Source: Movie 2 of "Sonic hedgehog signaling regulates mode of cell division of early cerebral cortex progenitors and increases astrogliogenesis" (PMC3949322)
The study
The authors culture cells from the dorsal telencephalon of embryonic day 13 mice, containing progenitors and post-mitotic neurons, add SHH, the hedgehog pathway inhibitor cyclopamine, or ethanol as control, and follow the cells by time-lapse microscopy.

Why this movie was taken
It is the cyclopamine condition (5 µM in the methods), to be compared with an ethanol control movie and an SHH movie. The treatment is not printed in the frames; it comes from the file name and caption. Left panel (1, green): Tau-GFP, which reveals neuronal differentiation. Right panel (2, red): red fluorescent protein from a retrovirus, which only dividing cells incorporate, so it marks infected progenitors and their descendants. The printed clock appears to read days - h:min:s, from 0 - 18:21:37 to 3 - 10:47:30, with 22 frames, about 3 h apart if evenly spaced. No scale bar is given.

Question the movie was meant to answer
With hedgehog signalling inhibited, what happens over time to the number and survival of green and red cells?

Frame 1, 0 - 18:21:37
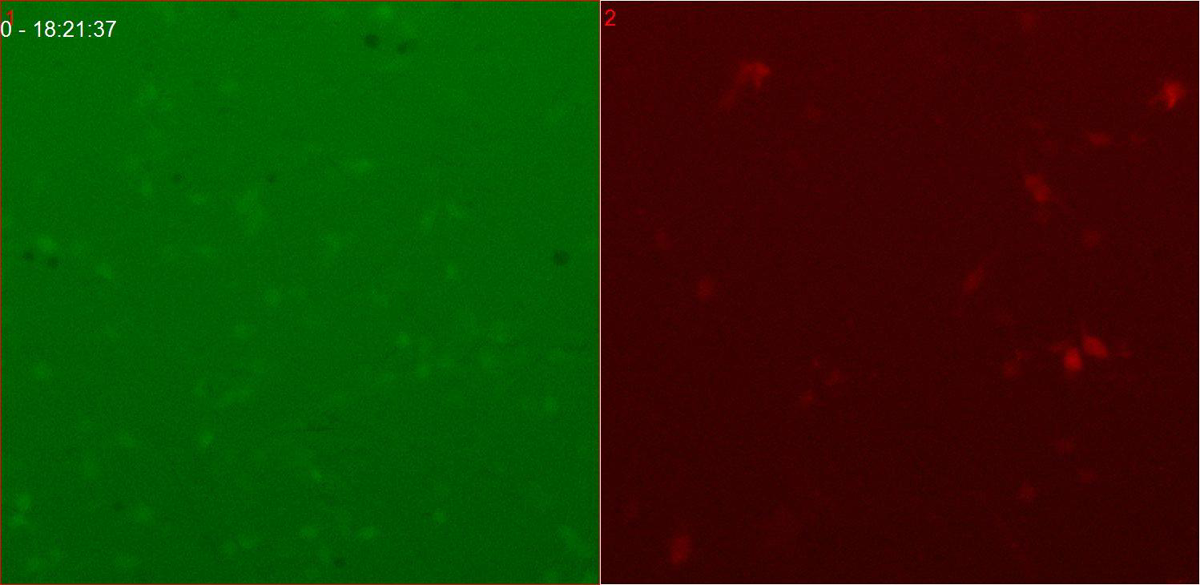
These are dissociated cells from the embryonic day 13 dorsal telencephalon, when cortical progenitors both renew themselves and produce excitatory neurons. Tau is a microtubule-associated protein switched on as neurons differentiate, so Tau-GFP reports cells that have left the cycle. The retrovirus can integrate only when the nuclear envelope breaks down at mitosis, so RFP marks cells that were dividing when infected, and their descendants; an RFP cell may therefore be a progenitor or already a newborn neuron. SHH normally binds Patched, releasing Smoothened to activate Gli transcription factors, which in many neural progenitors promote proliferation and survival. Cyclopamine binds and blocks Smoothened, so the movie asks whether these cells depend on hedgehog signalling, probably from ligand made within the culture.

At about 18 hours on the clock, many scattered cells already carry faint Tau-GFP, barely above background, so weakly expressing neurons could be missed. Roughly two dozen cells show RFP at very unequal levels, as expected if viral expression is still building up. Several are elongated or extend short processes, so they have attached and look alive. Two bright RFP cells lie side by side and are possibly sisters, though no division has been seen. This is the baseline; no drug effect can be judged yet.

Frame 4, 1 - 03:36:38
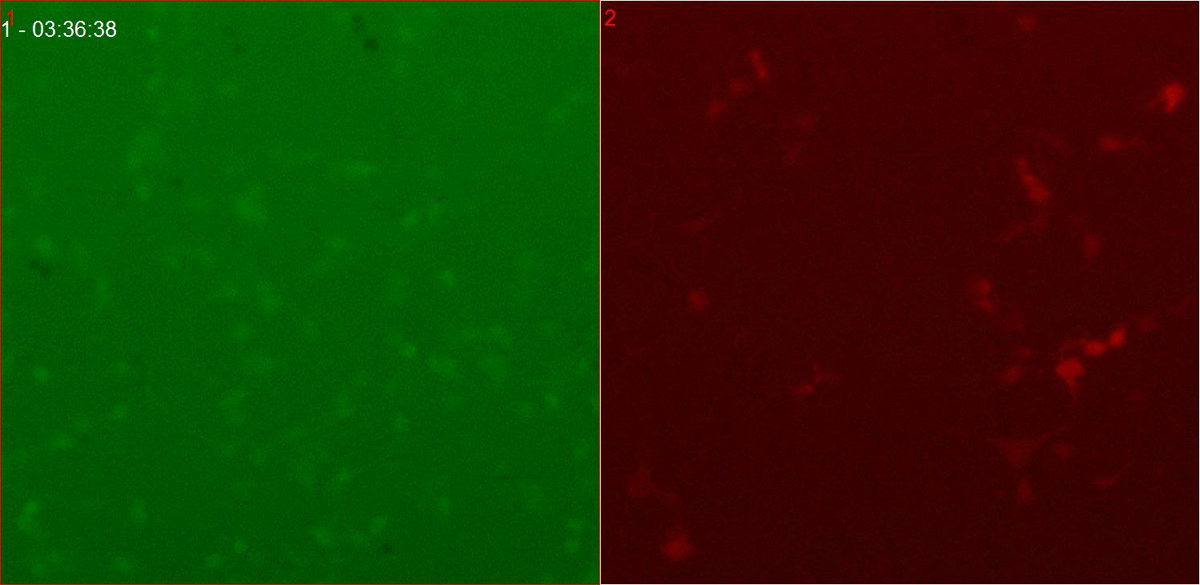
At least one RFP-labelled cell is still a cycling progenitor, and it divides despite the Smoothened block. The right-hand member of the bright pair withdraws its elongated shape and rounds up by about 21 h, as cells do when they enter mitosis. Three hours later two smaller RFP cells lie in its place, and they are still side by side and bright now, which argues against a dying cell breaking up. Its neighbour does not divide. An elongated RFP cell nearby is also replaced by two small bodies; this is probably a second division, but no rounded stage was caught.

Cyclopamine therefore has not stopped the cycle in every progenitor. Gli-dependent transcripts and cyclins may take time to run down, or these cells may rely on other mitogens such as FGF.

Other RFP cells change shape and extend processes, and a spread cell lower down has become visible, probably as viral expression builds. Tau-GFP remains faint and widespread, with no clear neuronal gain or loss. Widespread death is not evident.

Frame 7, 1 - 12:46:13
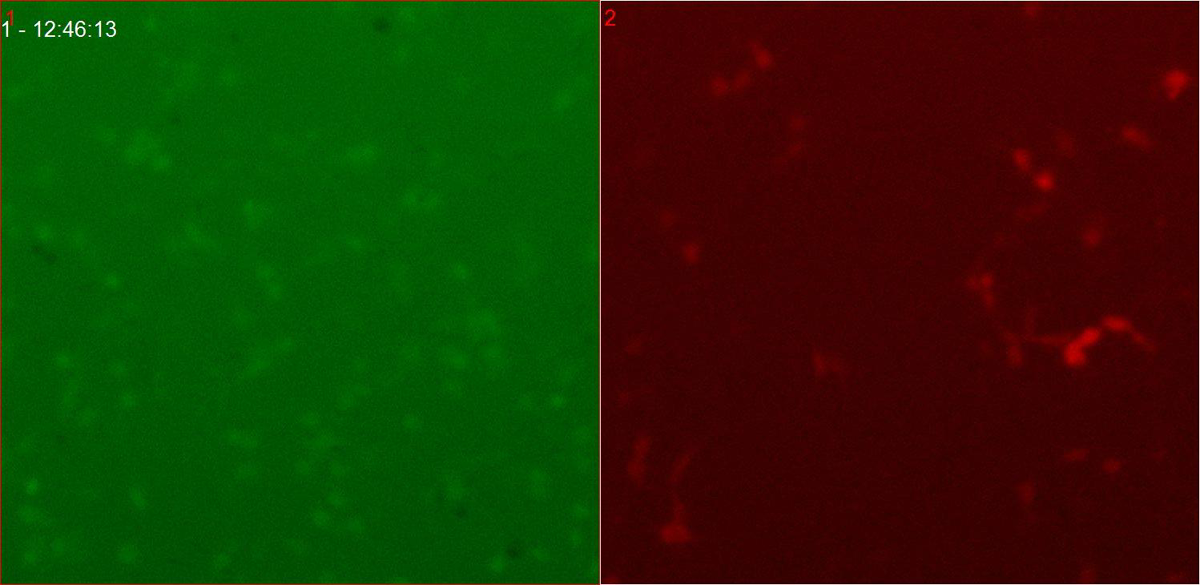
RFP-labelled cells keep producing and building under Smoothened block, with one probable loss. Above the bright family, a single elongated cell has become two distinct bright bodies by 06:39, and they remain a pair at 12:46. This is probably another division, though no rounded mitotic stage was caught. The two daughters of the earlier division elongate, and a thin process grows out from their cluster on either side, one reaching dimmer RFP cells nearby. Such growth needs microtubule assembly, so it fits early neuronal differentiation, but migrating progenitors also become bipolar and the family shows no matching Tau-GFP.

The faint, spread RFP cell becomes a spindle with long processes by 06:39, then is gone from its place. At 09:43 a cluster of small RFP bodies appears to its right, and three hours later only faint residue is left there. It probably migrated and then broke up; division followed by migration out of view is the alternative. One such loss cannot be attributed to Smoothened inhibition.

Across the field more cells now carry detectable Tau-GFP than at 03:36, about half as many again by 09:43, so neurons are probably accumulating reporter or newly differentiating. No net neuronal loss is evident.

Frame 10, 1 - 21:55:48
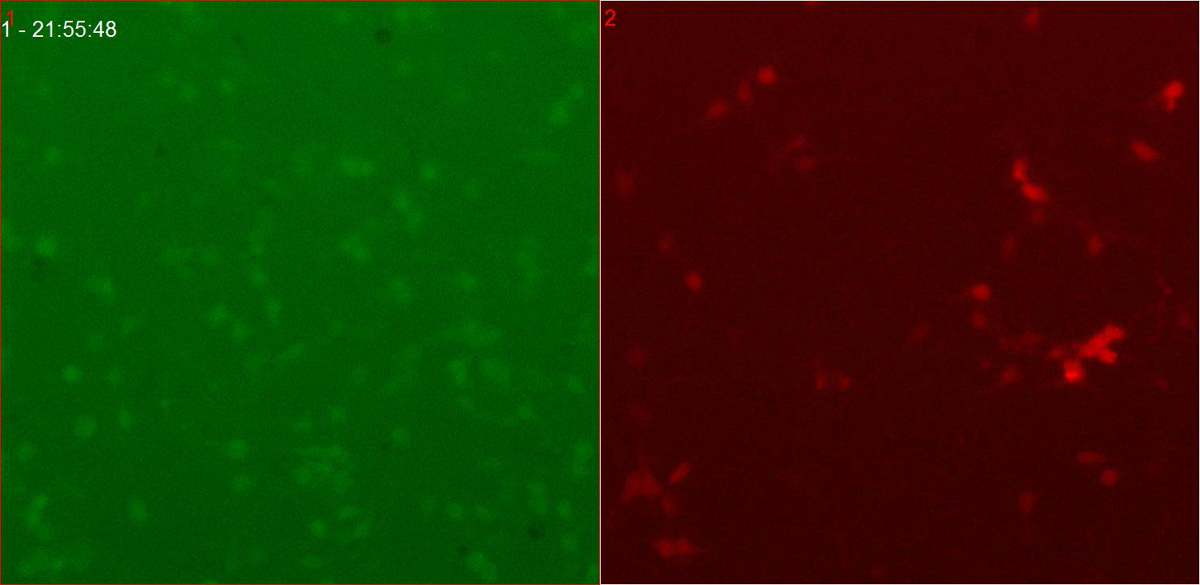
Under Smoothened block the RFP-labelled cells are still alive, and the bright family draws its cell bodies together while keeping one of its processes. The process on its right is gone and the chain of elongated bodies shortens over nine hours into a compact cluster with a rounder cell below; the thinner process on the left, toward dimmer RFP cells, persists. Adhesion between sisters probably explains the gathering, and the loss is selective rather than a general neurite collapse. The cluster seems to hold an extra body, but overlap makes a new division uncertain. Rounding alone could mean mitosis or stress.

Low in the field, the process-bearing cell broadens and by 18:52 two small bodies lie side by side at its base, possibly a division without a caught mitotic stage. A short spindle remains where the process ended, so the "process" I described may have included a second cell.

Dim puncta right of the cluster line up with a faint process that curves down from the pair above, which makes axonal varicosities more likely than loose fragments.

Tau-GFP cells are more numerous and somewhat brighter than at 12:46, which fits continuing neuronal differentiation; no broad loss or drug effect is evident.

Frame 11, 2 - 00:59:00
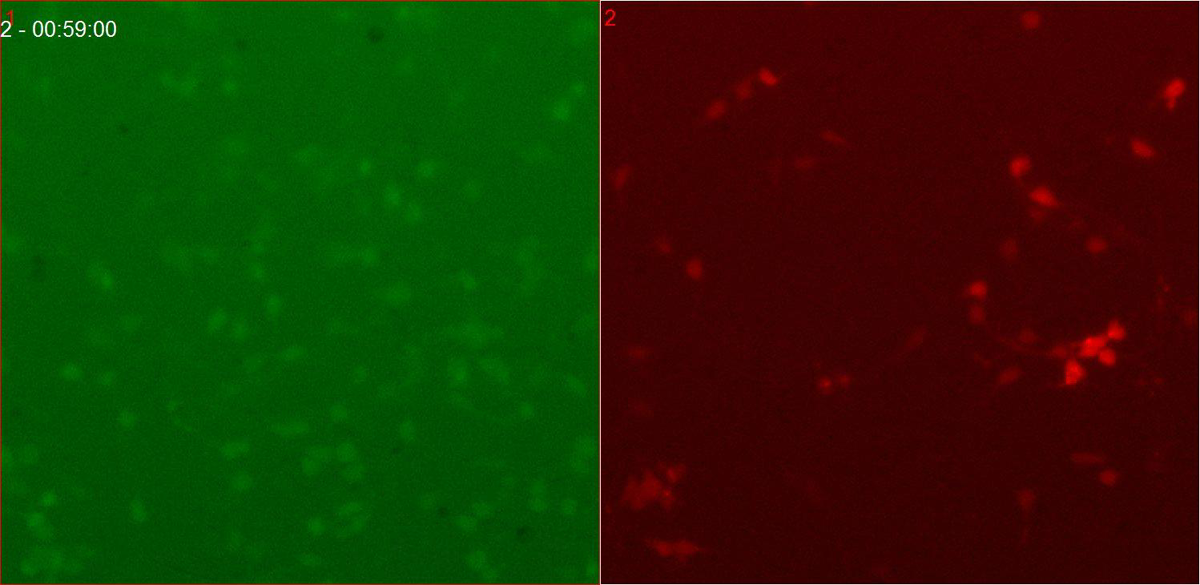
RFP-labelled cells remain alive and motile under Smoothened block, and the bright family's compaction has partly reversed. Its cluster loosens into about four distinguishable bodies, supporting the extra member suspected earlier, though no division was caught. The process on its left has persisted and now reads as a continuous curve toward a dimmer RFP pair. The rounder cell below becomes angular without yielding two daughters, making mitosis unlikely as the cause of its earlier rounding.

Above, two touching RFP cells draw apart while a faint strand still seems to link them, as expected of migrating cells. They are probably the two cells that replaced a single one on day 1. The low-field pair stretches into a spindle with tapered ends, so those bodies are intact cells rather than fragments. The lower-left group turns ragged, through either process outgrowth or early blebbing.

Two rounded Tau-GFP cells on the left are gone from their places; they may have moved, dimmed or detached. Most Tau-GFP cells persist, so broad neuronal death is still not evident.

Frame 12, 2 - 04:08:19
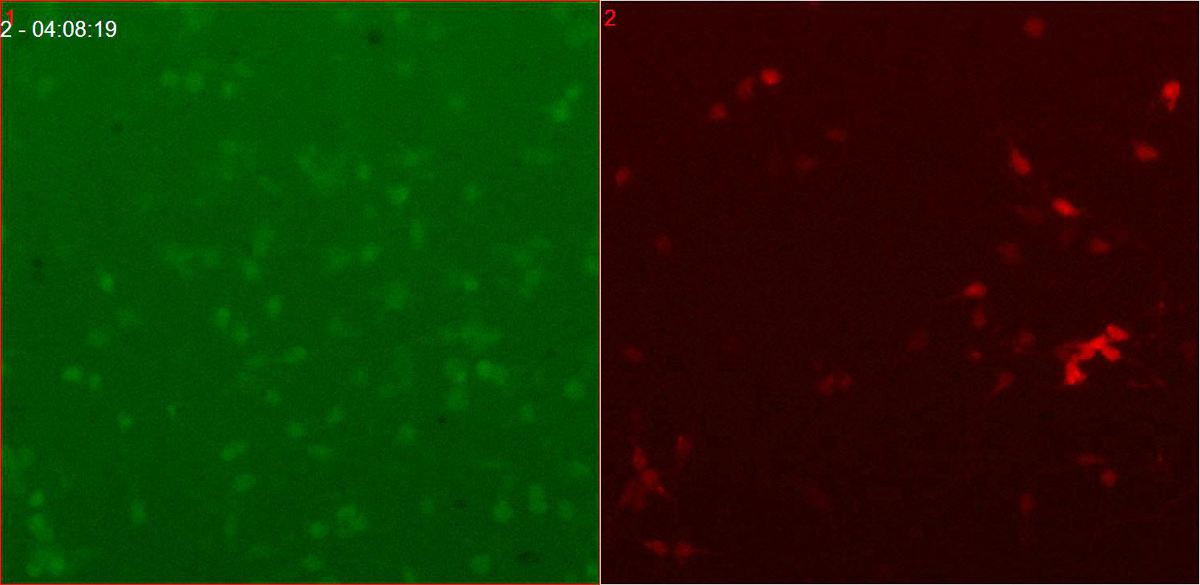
RFP-labelled cells polarise and migrate apart under Smoothened block, so the machinery for movement still works. The two probable sisters that were separating are now about 1.6 times as far apart. The upper one changes from round to elongated, with a process pointing away from its partner, while the lower tapers in the opposite direction. Each has probably rebuilt its actin and microtubules behind its own leading process. The strand between them is no longer clear.

The ragged lower-left group resolves into several separate, tapered cells with processes, which favours outgrowth over the blebbing I considered. The spindle just below it again shows two bodies, consistent with two adjoining cells.

One moderately bright RFP cell on the left is gone, with no fragments or obvious successor nearby. It may have died and detached, or migrated. The family's curved process persists in patches, its far part clearer than before. Tau-GFP cells stand out more sharply, but the background steps down in both channels here, so this is not evidence of new expression. They show no clear net loss, and with roughly forty RFP cells visible, survival remains largely intact.

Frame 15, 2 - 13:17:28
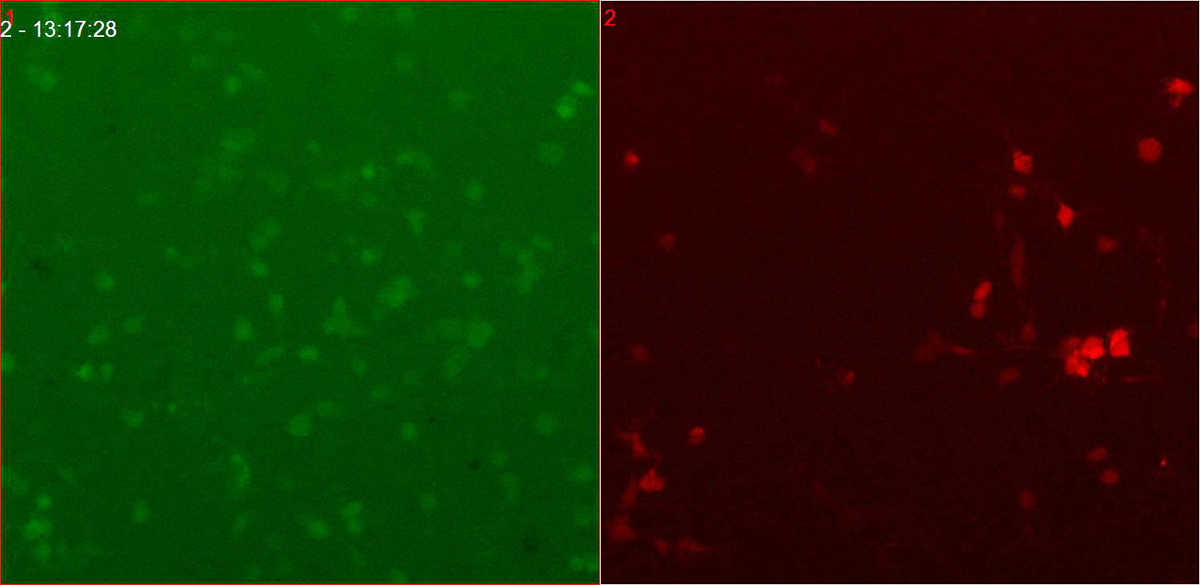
Loss of cells now becomes visible in both populations, while survival elsewhere continues. The three RFP cells in the upper left round up and shed their tapered shape by 07:11. Only one remains at 10:14, and none at 13:17. Among Tau-GFP cells, at least three become larger, rounder and brighter by 10:14, then are gone by 13:17. Rounding and enlargement before disappearance suggest swelling followed by rupture or detachment; no fragmentation is caught. Loss of hedgehog-dependent survival signalling could contribute, but ordinary culture attrition could look the same. The cell at the top margin may simply have moved out of view.

On the right, a spindle-shaped RFP cell becomes round by 10:14 and covers about 1.6 times that area three hours later, still undivided. That is long for a normal mitosis and resembles the swelling seen in the lost neurons.

The two separating cells stop moving apart and rebuild thin processes, while a dim cell below stretches into a spindle. The bright family forms tight clumps and now bears a long, nearly continuous process to its left. About a quarter of RFP objects also carry Tau-GFP, more than chance overlap would give, so some infected progenitors have probably produced neurons despite the block. Tau-GFP cells remain widespread.

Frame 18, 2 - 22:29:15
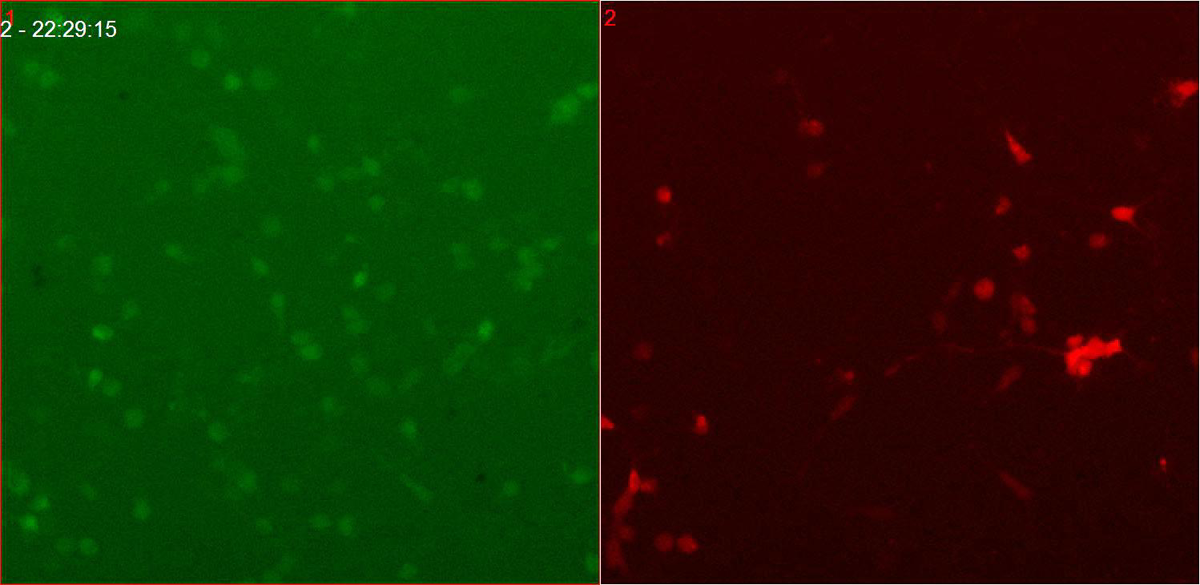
RFP-labelled cells diverge further under Smoothened block: several are lost while others keep migrating. The rounded, enlarged cell on the right is gone by 16:20, leaving only a faint residue and no daughters. This weakens the delayed-division reading and favours swelling followed by rupture or detachment, though the loss falls between frames. Low on the right, two neighbouring RFP cells become one rounded cell by 16:20 and none by 19:26, probably two more losses.

The lower of the two separating cells reverses, returning beside a dimmer cell by 16:20, then moves away and ends with a forked leading process. Its cytoskeleton can evidently repolarise within hours. A dim spindle below it compacts, then two bodies lie in its place by 19:26 and draw apart. This could be division, but the lower cell of a touching pair nearby leaves its place at the same time and may have moved in; its remaining partner becomes round and enlarges.

The bright family stays clustered, with a long, thin process extending to the left, so its cells remain viable. Two dim RFP cells in the upper left brighten, probably through reporter accumulation or rounding. Tau-GFP cells begin to thin, down by roughly a tenth over nine hours, as some broad ones near the centre disappear or compact.

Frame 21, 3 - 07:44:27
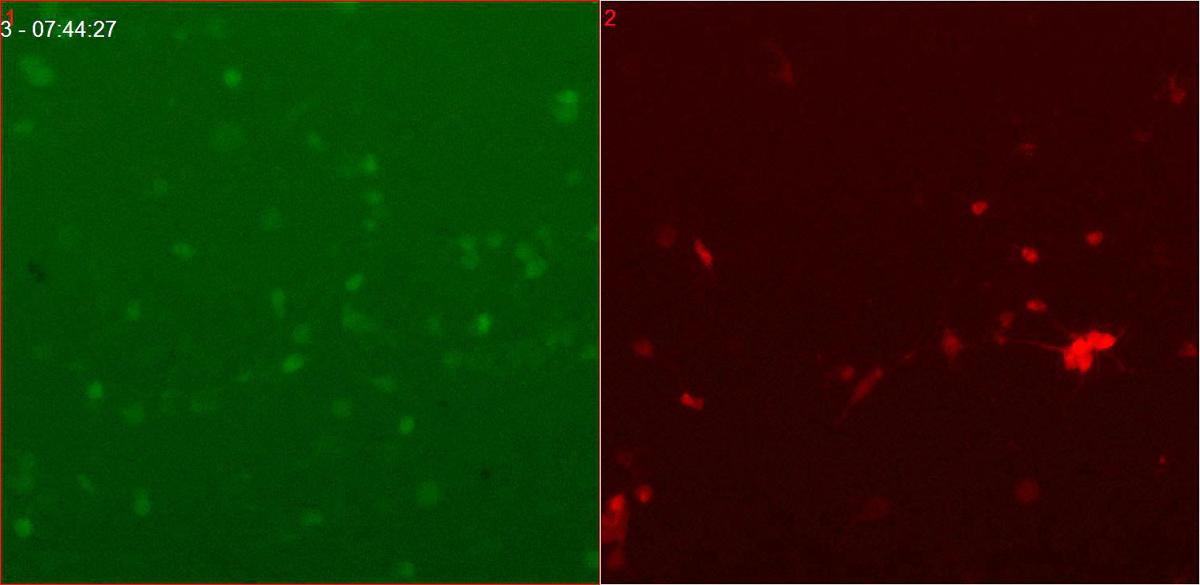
Loss now outpaces renewal among the RFP-labelled cells, and Tau-GFP cells thin out too. On the right, the spindle with the single leading process keeps its shape at 01:32, rounds up by 04:41, and is a faint residue by 07:44. Its fork-bearing neighbour loses most of its branching by 01:32 and is gone three hours later. A dim spindle below and left of the bright family rounds, swells to about one and a half times its area and vanishes, as does the round cell above it. Near the top right margin, a cell that had stayed bright from the start drops to a ragged residue by 01:32. Two rounded cells low on the left also go. Process collapse, swelling and loss of RFP suggest death with membrane rupture or detachment; no caught fragmentation shows apoptosis.

Survival is selective: the bright family keeps its long process and fine projections, a star-shaped cell has formed along that process's path, and a cell on the left elongates while migrating. Contact with sisters might support the family.

The Tau-GFP decline steepens, with numbers in the upper and lower fields about halved since 22:29. The ethanol movie shows no comparable fall over the same hours, which argues against light exposure and age alone. That field is denser, though, so reduced hedgehog survival signalling and poorer support at low density both remain plausible.

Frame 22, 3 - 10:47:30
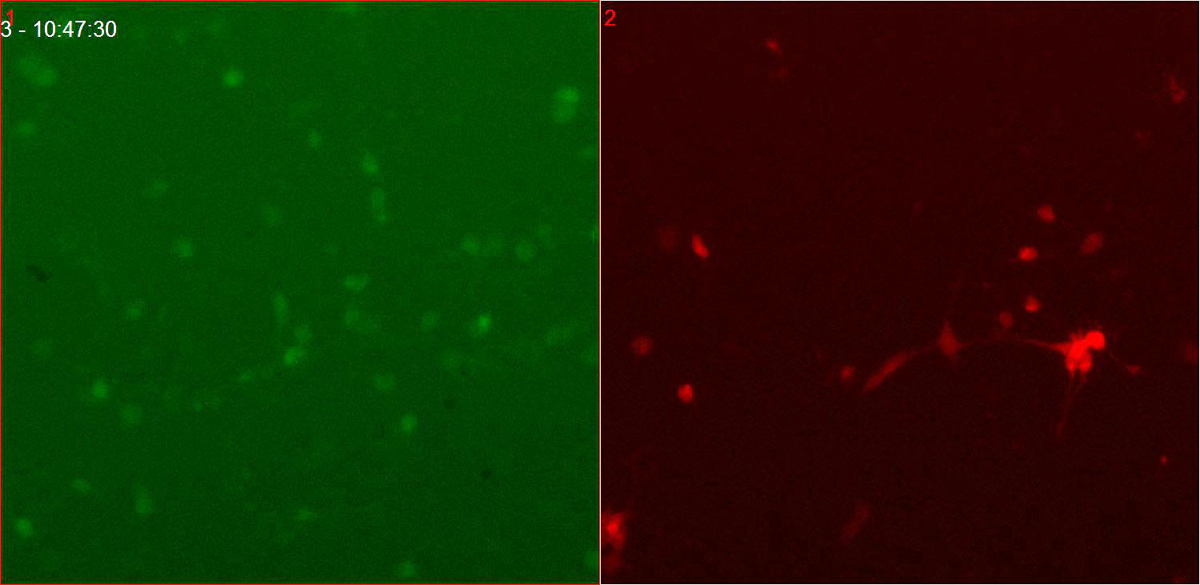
The culture ends with its survivors still building neurites while losses continue around them. The bright RFP family, alive after more than two days of Smoothened block, thickens the base of its long process, and its faint downward process becomes much brighter and thicker. A short process toward the lower right now ends in a small body, possibly a growth cone or varicosity. The star-shaped cell sharpens into a pyramid-like form with an ascending process; its side branch meets or nearly meets the family's, though contact is unproven.

Below them, a large rounded cell disappears from the RFP and Tau-GFP panels together. It was a spindle in both panels some twelve hours ago and then rounded and swelled in both. This supports a neuron born from an infected progenitor, lost by rupture or detachment rather than by silenced expression; autofluorescence of a dying cell would not explain the earlier matching spindle. The lower-left group loses a rounded cell, and two left-hand cells compact.

A few more Tau-GFP cells fade or vanish. Smoothened inhibition thus leaves neurite growth possible in some cells. The ethanol field at this time keeps most of its Tau-GFP cells and more RFP cells than it began with, so the late attrition is stronger here, although one field per condition cannot fix its cause.

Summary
Embryonic cortical progenitors can divide and produce neurons, and SHH, acting through Smoothened and Gli factors, can support proliferation and survival. In mice, deleting Smoothened in the dorsal telencephalon lengthens the progenitor cell cycle and reduces cortical size [PMC10778342]. Here cyclopamine blocks Smoothened. RFP marks cells that were cycling when infected, plus their descendants; Tau-GFP reports neuronal differentiation. At 0 - 18:21 about two dozen or slightly more cells show RFP, and many carry faint Tau-GFP. One progenitor rounds up at about 21 h and is replaced by two daughters, and at least one other division is probable, so the block does not stop every division. Through 2 - 04:08 RFP cells mostly survive, extend and retract processes and migrate, and detectable cells of both kinds increase through some mix of division, immigration and reporter accumulation. From about 2 - 07:11 RFP and Tau-GFP cells round up, often swell, and disappear, probably by rupture or detachment. Loss broadens by 3 - 07:44. At 3 - 10:47 one bright RFP family persists with long processes, near a pyramid-like cell and a spindle-shaped cell.

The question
The movie shows an early rise and a late decline. RFP cells go from about 27 at 0 - 18:21 to about 40 by 2 - 04:08, stay near that until about 2 - 22:29, then fall to about 25 at 3 - 10:47, near the starting number. Detectable Tau-GFP cells roughly double to a peak near 2 - 07:11 and then fall by about half, most in the upper and lower fields. Survival is selective. The control movies help. By a common detection criterion, RFP objects increase up to 2 - 00:59 in all three conditions (19 to 40 with cyclopamine, 38 to 62 with ethanol, 65 to 118 with SHH). From 2 - 04:08 they part: 41 to 30 with cyclopamine, 72 to 97 with ethanol, 131 to 188 with SHH. Tau-GFP falls only slightly from its late peak in ethanol and is maintained with SHH. The distinctive feature of cyclopamine here is therefore late loss, not absence of early increase. Limits remain: one field each, about a third as many detectable Tau-GFP cells at the start as in ethanol, a baseline step at 2 - 04:08 in all movies, and three-hour gaps that hide births and deaths. Low density or non-hedgehog effects of the drug could contribute.

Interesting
First, the bright clustered family survives while many other RFP cells disappear. Sister contact may provide adhesion or local survival signals, or this clone may simply be robust; neighbours alone do not protect, since the upper-left trio and members of other close pairs were lost. Confidence is low with one family. Compare survival by clone and neighbour number, then disrupt N-cadherin.

Second, this family grows long processes while its Tau-GFP stays near background, even though other RFP cells do show Tau-GFP: about a quarter of RFP objects overlap it by 2 - 13:17, against a chance level of about one in fifteen. Neurons are thus probably born from infected progenitors under cyclopamine, and several of the cells that swell and vanish are double-labelled. The family could contain progenitors with radial-glia-like processes, neurons with weak Tau-GFP, or cells lacking the reporter. Confidence is moderate in the mismatch, low in identity. Fix after imaging and stain for Pax6, Tbr2, βIII-tubulin and GFP.

Third, several process-bearing cells round up and enlarge before vanishing, mostly after day two, some to more than one and a half times their former area. Swelling points more toward lytic death or loosening adhesion than toward shrinkage apoptosis. Large round Tau-GFP cells also appear in the ethanol movie, so this form of loss may not be specific to the drug even if its frequency is. Confidence in the sequence is moderate; in its cause, low. Image every few minutes with caspase and membrane-integrity reporters at matched densities, vary light dose, and try a Smoothened agonist or active Gli rescue.

